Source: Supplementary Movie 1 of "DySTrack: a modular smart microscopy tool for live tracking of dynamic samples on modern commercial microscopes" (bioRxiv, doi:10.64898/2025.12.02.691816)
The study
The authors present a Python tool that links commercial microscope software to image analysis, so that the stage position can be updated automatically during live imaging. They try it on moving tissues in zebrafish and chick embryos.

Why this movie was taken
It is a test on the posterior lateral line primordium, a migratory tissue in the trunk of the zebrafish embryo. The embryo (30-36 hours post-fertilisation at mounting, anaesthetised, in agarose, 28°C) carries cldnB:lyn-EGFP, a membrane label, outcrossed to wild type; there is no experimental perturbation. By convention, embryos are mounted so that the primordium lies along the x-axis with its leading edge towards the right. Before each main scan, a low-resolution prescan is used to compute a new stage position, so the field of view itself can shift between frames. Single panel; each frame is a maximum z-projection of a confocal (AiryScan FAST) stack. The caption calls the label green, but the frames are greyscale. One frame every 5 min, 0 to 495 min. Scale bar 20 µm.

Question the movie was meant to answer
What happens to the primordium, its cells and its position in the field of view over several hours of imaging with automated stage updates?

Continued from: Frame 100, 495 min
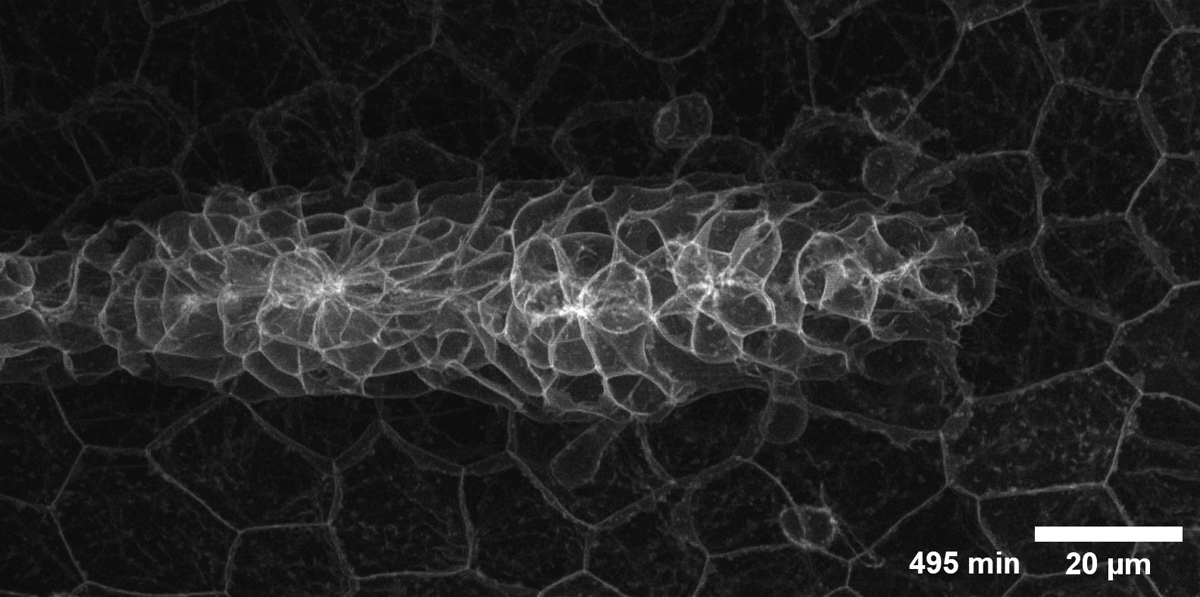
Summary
The lateral line primordium migrates tailward as a cohesive tissue while its cells divide and form rosettes. In other work, self-shaped Cxcl12a gradients guide it and FGF drives apical constriction; this movie shows membranes only.

From 0 to 495 min it travelled about 0.52 mm past the overlying skin, averaging 1 µm/min, but unevenly. Until about 45 min a rear cluster lagged behind a thinning neck, then left view. When the tissue's end came back into view at 135-200 min it tapered onto a thin strand with no cluster close behind, so that cluster was probably deposited. Leaders outran followers at 45-55 min and advanced slowly at 125-180 min while the body shortened and broadened. They surged again at 200-220 min, and followers caught up by 235 min. New apical foci appeared behind the tip (clear by 90-105 min). Rosettes were also rearranged: the rear rosette's paired foci parted from about 12 to 20 µm (135-165 min), and two neighbouring foci apparently merged (180-235 min), then shed a small convergence (by 250 min). From 260 min the rear rosette separated in shape, with a boundary by 345 min, but no second deposition was seen. Cells repeatedly rounded to about 10 µm; several clearly or probably divided and daughters flattened back into the tissue.

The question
The movie answers it clearly for migration and position, partly for deposition and cell fate. The skin polygons are replaced throughout, while the leading edge stays at the same place in the field (standard deviation about 2 µm over all frames); only a thin lamella reached some 8 µm further at 475-480 min. The tissue therefore moved about three field widths and the stage kept up, through both stalls and surges. It stays cohesive and keeps dividing (80-85, 280-295, 390-395 and 450-455 min) and remodelling rosettes. Because the field follows the front, the rear cluster is lost after about 50 min and the rear rosette by 475 min, so no deposition is completed in view. Five-minute sampling and projection also obscure many daughters. No untracked control is shown. The companion movie of three primordia, with tracking reverted, shows similar long travel and clusters left behind on thin strands.

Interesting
1. Leaders and followers alternate between stretching and compaction (45-55, 125-180, 200-235, 275 min). Elastic coupling with intermittent leader traction could explain this, but in other work stress on the substrate peaks in the middle-to-rear region [PMC13286361], so rear cells may drive part of it. I am confident of the speed differences, but not of the cause or any regular period. Traction imaging at higher speed, with laser cuts behind the tip, would test it.

2. Rosette number seems to follow strain. Two foci merged during and after the slow-leader phase, and their product probably split at 245-260 min as the rear lagged; the fragment approached the middle rosette (18 to 12 µm, 300-345 min), then drew back to 18 µm by 475 min. In other work, slowing leaders fuses rosettes and slowing trailing cells splits them [PMC12190344]; this unperturbed embryo may show the same plasticity. The rear pair, however, parted while the front compacted, so local lag matters too. My confidence is moderate, since projection can overlap foci. ZO-1 and lumen markers with 3D cell tracking would show whether apices truly fuse and part.

3. Dividing cells may briefly lose traction: a marginal mitotic cell slipped rearward past its neighbours at 55 min, and the tip slowed at 380-390 min beside a rounding cell. My confidence is low, given so few events. Aligning tip speed to many mitoses with a chromatin marker, and blocking division, would test it.

